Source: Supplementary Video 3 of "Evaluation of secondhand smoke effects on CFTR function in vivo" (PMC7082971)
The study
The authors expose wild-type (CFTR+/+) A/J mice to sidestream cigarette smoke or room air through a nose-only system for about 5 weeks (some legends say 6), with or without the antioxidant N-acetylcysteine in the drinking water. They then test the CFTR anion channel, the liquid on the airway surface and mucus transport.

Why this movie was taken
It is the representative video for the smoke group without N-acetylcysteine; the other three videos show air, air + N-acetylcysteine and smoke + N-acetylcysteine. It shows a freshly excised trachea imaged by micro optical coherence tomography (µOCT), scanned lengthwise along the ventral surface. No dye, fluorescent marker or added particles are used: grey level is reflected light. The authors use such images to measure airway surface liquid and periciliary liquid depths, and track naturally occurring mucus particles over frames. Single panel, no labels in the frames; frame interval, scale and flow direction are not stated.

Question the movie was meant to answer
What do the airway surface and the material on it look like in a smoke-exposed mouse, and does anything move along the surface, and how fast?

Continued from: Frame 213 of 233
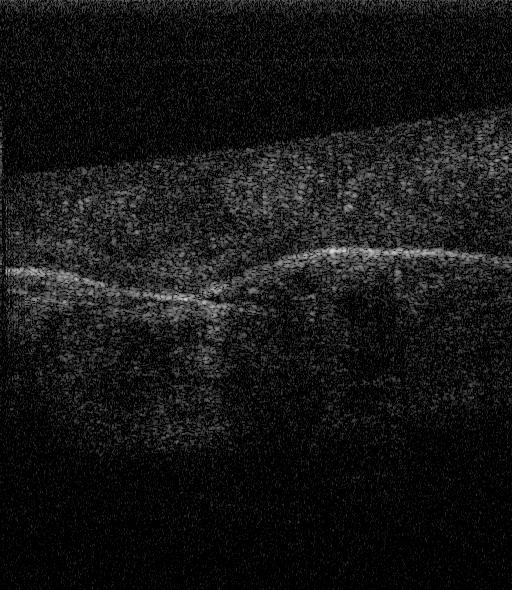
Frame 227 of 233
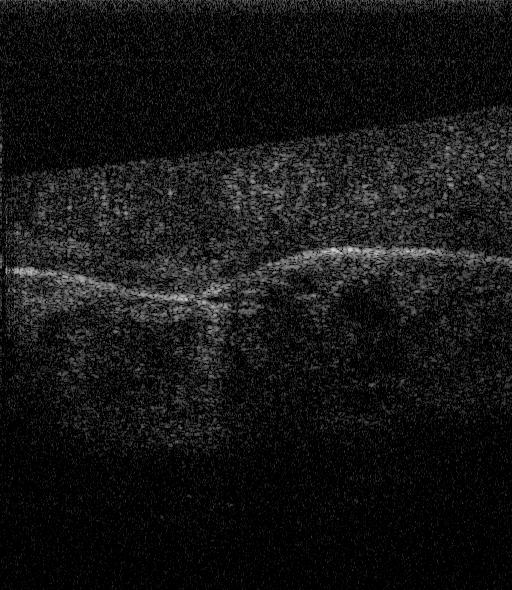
Two tracers that overlap in time move differently because they ride different limbs. Along the top of the slope eddy a speck drifts toward the crest by about 1% of the scan length from frame 213 to 227, while one on its far side sinks. Far beyond the crest another climbs, and over the dip specks rise and turn toward the hump. Each agrees with an eddy of the same sense, so their unequal motion is organised flow.

The bright group near the crest at frame 213 is gone by 215 without a visible path, and a mid-layer speck beyond the crest stands out only at 225. Such brief appearances still fit particles crossing the thin plane.

Beneath the hump, the weakly scattering pocket with brighter margins, possibly cartilage, keeps its position, and so does the tissue pattern under the foot, so the point just under the line that fades by 220 need not mean drift of the plane. The liquid has kept turning without visible slowing, which would be unlikely for a decaying disturbance from handling and favours a continuing driver such as ciliary beating.

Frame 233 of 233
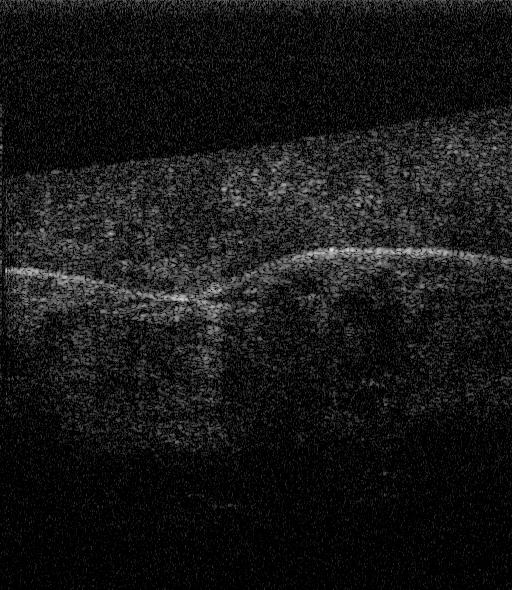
The liquid ends the movie still circulating. These last six frames are too few for large steps, but specks along the top of the slope eddy and over the dip creep on in their usual directions. The mid-layer cluster seen at frames 228 to 230 and again at 233 can look parked for the same reason.

Across the movie, three side-by-side eddies turn in the same sense: liquid near the free surface drifts from the dip past the hump, and fluid near the epithelium beyond the crest returns faster. The slope eddy turns by a little under half a revolution in all. The tissue under the foot of the slope keeps its pattern, so this is flow and not plane drift.

Small spots at the epithelial surface, at the foot of the slope and beyond the crest, flicker rhythmically, repeating about every 2.3 to 3 frames. Beating cilia would do this, though faster beating could be undersampled. Probably, then, this smoke-exposed epithelium still drives liquid. It circulates in loops, and no net delivery of mucus along the airway is shown. Periciliary depth, CFTR function and absolute speed are not reported.

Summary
A healthy tracheal epithelium secretes chloride and bicarbonate through CFTR. Water follows, mucins unfold, and cilia beating in a thin periciliary liquid carry mucus toward the larynx. In cultured human airway cells, smoke extract reduces CFTR-mediated anion transport, surface liquid depth and mucus transport (PMC3387224).

Here the strongly reflecting line is probably the fibrous layer beneath the epithelium. The epithelium lies above it, veiled by a cloudy pool of liquid that ends at a sloping edge, probably the free surface. The tissue holds still from frame 1 to 233. The liquid does not: it turns slowly in three side-by-side eddies, over the dip, above the rising slope and beyond the crest, all in the same sense. Near the free surface it drifts from the dip past the hump; near the epithelium beyond the crest it runs back, faster. Specks look parked because the drift takes roughly ten frames to move one by its own width. The flow persists without visible slowing, so something keeps driving it, probably the cilia.

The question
Yes, material moves, but in loops. The speck above the slope advances by about 1% of the scan length between frames 48 and 63, and a speck over the dip moves by more than 1% between 89 and 99. The upper liquid travels about 0.07 to 0.11% of the scan length per frame, and fluid near the epithelium beyond the crest about 0.1 to 0.2%. The slope eddy makes a little under half a turn in the whole movie. No particle was seen to be carried along the length of the airway, and the direction of the larynx is unknown.

The movie states no scale or frame interval. If it used the settings typical of the method, 0.5 mm scans at 32 to 40 frames per second (PMC3553101), these would be roughly 10 to 25 µm/s above and 15 to 45 µm/s near the epithelium. Submerged, unstimulated mouse tracheas moved particles at about 39 µm/s in other work (PMC2654158). The air-exposed companion movie also shows opposed streams, with near-epithelium flow of a similar size per frame. One movie per group, with different liquid depths, cannot show or exclude a smoke effect. Nor can periciliary depth or CFTR function be read here.

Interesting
First, the liquid recirculates. Floor-driven flow in a confined pool is the likely cause; evaporation at the free surface could also stir it. I am confident of the circulation, less so of the driver. Stopping ciliary beating while filming, or covering the pool to prevent drying, would decide.

Second, a few spots on the epithelial surface flicker rhythmically, every 2.3 to 3 frames, at the foot of the slope and beyond the crest. The air-exposed movie has many such spots. They are probably ciliary beating, possibly undersampled. Fewer visible spots here may mean fewer active cells, or only that moving particles overhead hide them. Faster imaging after gently clearing the liquid would tell.

Third, the more reflective column beneath the foot of the slope keeps a fixed speckle pattern, while tissue under the eddies flickers. It lies below the particle-poor gap between two eddies, so light probably reaches it through clearer, quieter liquid, and its brightness need not mark a gland or connective tissue. This is a strong spatial match but still an inference. Imaging the same site after rinsing would test it.

